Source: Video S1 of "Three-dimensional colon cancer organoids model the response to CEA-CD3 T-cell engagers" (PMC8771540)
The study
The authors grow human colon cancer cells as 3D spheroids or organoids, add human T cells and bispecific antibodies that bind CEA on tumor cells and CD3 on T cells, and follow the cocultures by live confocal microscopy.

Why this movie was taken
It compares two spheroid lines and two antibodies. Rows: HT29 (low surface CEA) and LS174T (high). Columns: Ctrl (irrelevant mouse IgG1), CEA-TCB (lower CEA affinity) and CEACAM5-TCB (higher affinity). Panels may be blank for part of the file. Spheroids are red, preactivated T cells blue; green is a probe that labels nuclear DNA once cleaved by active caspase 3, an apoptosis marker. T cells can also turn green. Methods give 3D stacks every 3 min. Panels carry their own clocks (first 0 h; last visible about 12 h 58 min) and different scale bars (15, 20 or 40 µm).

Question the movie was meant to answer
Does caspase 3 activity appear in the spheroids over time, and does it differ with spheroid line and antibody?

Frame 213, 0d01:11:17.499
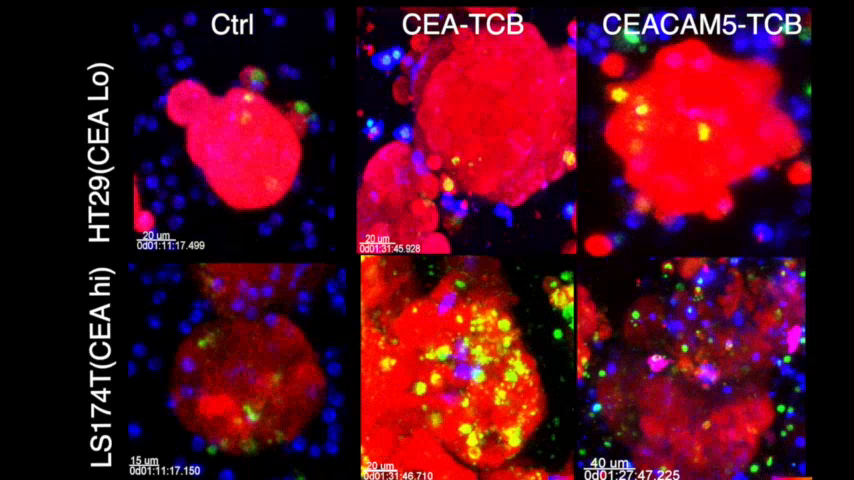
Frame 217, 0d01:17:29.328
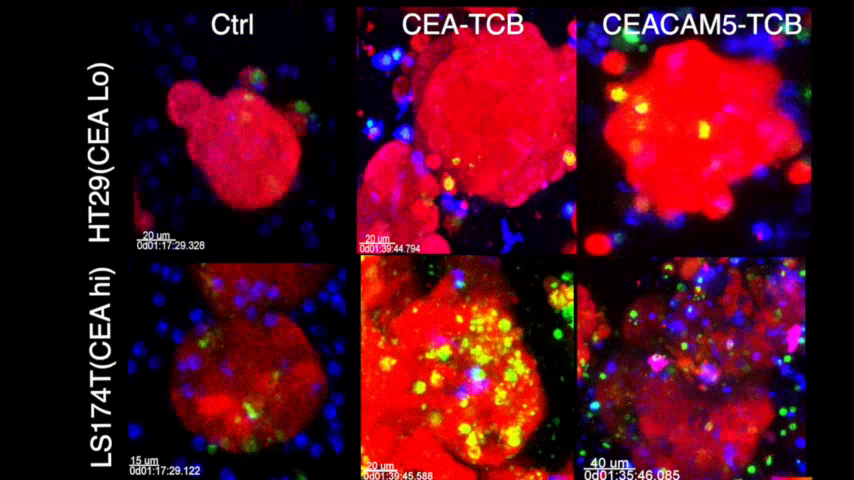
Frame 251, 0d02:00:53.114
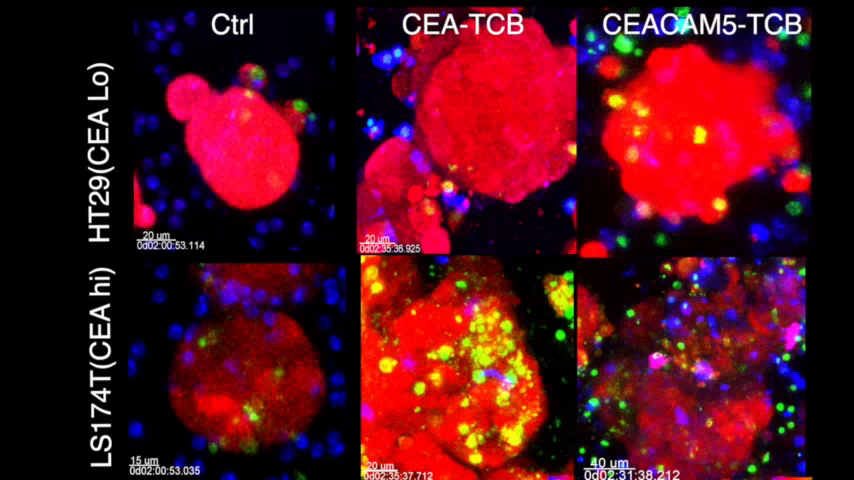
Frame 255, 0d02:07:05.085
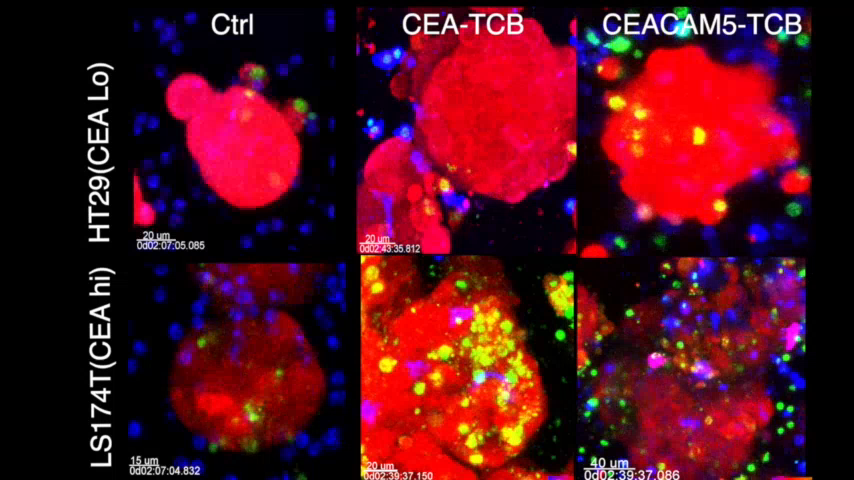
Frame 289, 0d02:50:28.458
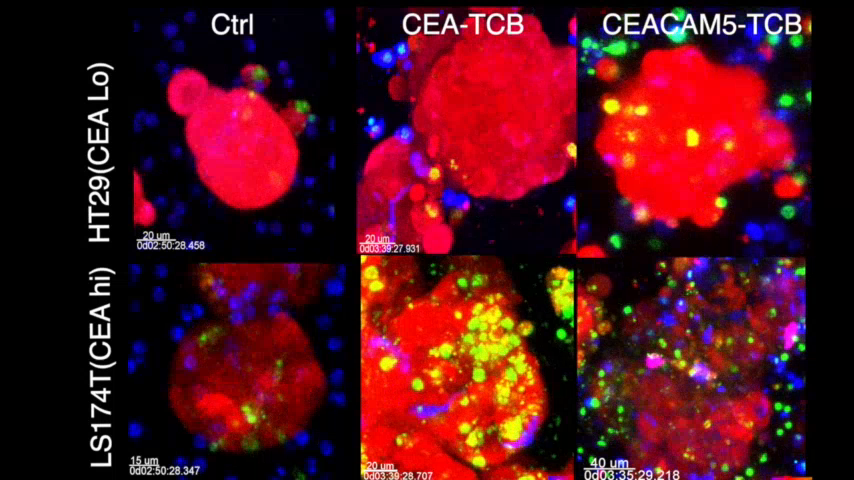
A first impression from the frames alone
Cells around CEACAM5-TCB spheroids turn caspase 3-positive in large numbers, even beside low-CEA HT29, and mostly stay whole. Seen: from about frame 210-224, round cells outside HT29 with CEACAM5-TCB become positive, first in an upper-left cluster and later all around, while the tumor itself gains only scattered spots. The same happens around LS174T, where many of these bodies carry T-cell label. Cells around the controls and the CEA-TCB tumors stay mostly negative. Many positive bodies keep a similar size for hours, some are pointed or stretched, and few visibly break into fragments. Established: strong CD3 triggering can cause activation-induced T-cell death, and caspase 3 can be active sublethally in activated T cells. Inference: the high-affinity antibody may drive strong T-cell triggering, possibly through CEA shed into the medium or carried on T cells, so caspase signal would not equal tumor killing. Some positive bodies could be shed tumor cells.

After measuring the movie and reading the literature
Cell-death signal appears outside tumors too
In the two filmed spheroid cultures given the tighter-binding antibody, many cells outside the tumor light up for the cell-death enzyme caspase 3; in a few the lit cell can be traced back to a T cell, but for most the identity and the cause are not shown, and patient organoids with the same antibody did not clearly repeat it.

Tests this claim needs but cannot get here: the same T cells, laser and display across antibodies; T cells with antibody and no tumor; a viability dye. The one repeat available went against it: in Video S2, with the same antibody, T cells around a strongly caspase-positive organoid stay blue (0-2 green, 7-12 blue-only over about 10 h).

What is seen. In both CEACAM5-TCB spheroid panels, caspase-positive bodies accumulate outside the tumor: 0 to 1770 green pixels around HT29 and 133 to 1665 around LS174T, while both controls stay at or below 0.6% of outside area. By count, HT29 goes from 0 green and 11 blue-only to 12 and 1; controls keep 0 green among 8-24 blue cells. In LS174T some were green from the start. CEA-TCB fields hold too few free T cells to compare.

Are they T cells? Some are. Blue cells turning green were followed in 3 of 22 tracks (HT29) and 5 of 42 (LS174T), against 0 of 127 in the controls and HT29+CEA-TCB. My first, larger site test was inflated by bodies already green. The clean version finds blue before onset in 5 of 8 HT29 events (random 19%, p=0.017) but 0 of 5 in LS174T; none of the 13 was red. Most late green bodies carry no visible blue (3 of 10 and 6 of 14 do). So T cells are a likely main source beside HT29, about even odds, and beside LS174T tumor debris is at least as likely.

Staying whole is not established: 9 of 52 and 20 of 56 tracks last about 2 h or more, some bodies bud, and dead nuclei keep this dye.

Cause is untested. Stronger triggering by CEACAM5-TCB is supported by CD137 data, and activation-induced death is established biology. But in Fig S5A the low-death-dye CD45+ gate is no smaller with CEACAM5-TCB (43.3%) than with IgG plus dexamethasone (39.3%), which does not suggest broad T-cell loss. Batch or illumination could explain the panels. Shed CEA is untested.

The paper knew part of this: caspase-positive T cells were excluded from quantification, and Fig 1B/E show them at 12 h. Figs 1-4 and S3-S5 plot no T-cell caspase. What remains is a modest, unquantified side observation. Rescoring the raw stacks for caspase in T cells by antibody, with matched acquisition, would settle whether the difference is real.

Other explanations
1. T-cell batch, illumination or acquisition differing in the CEACAM5-TCB spheroid wells, about 25% as the cause of the difference. For: different zoom, scale bars and saturation, no clock in the HT29 panel, no repeat in Video S2. Against: both lines show it, also in Fig 1B/E. Not testable here.
2. Killed tumor cells or debris that lost the red label: about 25% as main source in HT29, about 50% in LS174T, where the tumor dissolves and newly unmasked area is counted as outside. For: 0 of 5 LS174T onsets blue; most green bodies carry no blue. Against: 0 of 13 clean onsets red beforehand.
3. Sublethal caspase in live activated T cells, about 10%. Persistence of some bodies fits, but dead nuclei keep the dye; no viability dye.
4. Blue-to-green bleed-through or display gain, under 5%: bright blue cells in controls and in the same LS174T panel stay non-green.
5. Shed CEA driving T cells: untested. CEA-TCB's epitope hardly binds soluble CEA; nothing read tests CEACAM5-TCB.

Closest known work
PMC8771540 (source, opened) is nearest: same cultures, caspase-positive T cells named as an exclusion and visible in Fig 1B/E. Left as new: only that the outside signal differs between these panels and was not plotted.
PMC11087266 (opened at passages): high- and low-affinity CEA TCBs on organoids with caspase-3/7 imaging; caspase is read in organoids, no T-cell caspase found in those passages.
PMC12641798 (opened at passages): CEA-TCB's epitope is near the shedding site, soluble CEA binding negligible; passages do not cover T-cell death.
PMC7960983 (review, opened by keyword): one hit on CD3 affinity and cytokines, nothing on T-cell death.
PMC5609962 (abstract only, not opened): activation-induced death of primary human T cells via membrane TNF.
PMC9313125 (abstract only, not opened): trogocytosis and fratricide of CAR T cells.
Eight searches found no paper comparing T-cell caspase between these two engagers; the search was limited.

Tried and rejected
The large site-based onset test of a check (n=52, 51) is withdrawn as evidence: it mixed in bodies that were already green, and used several random controls per onset as if independent. The clean version leaves 8 and 5 onsets and supports HT29 only. Percent-of-area growth in HT29 was rechecked as absolute pixels. Body size gave no consistent answer (HT29 green 7.0 vs blue 11.9 px; LS174T 8.8 vs 7.3 px). Distance from tumor gave no pattern in 13 onsets. Bleed-through rejected as main cause. Black or dim HT29 control frames were skipped in tracking and counting.

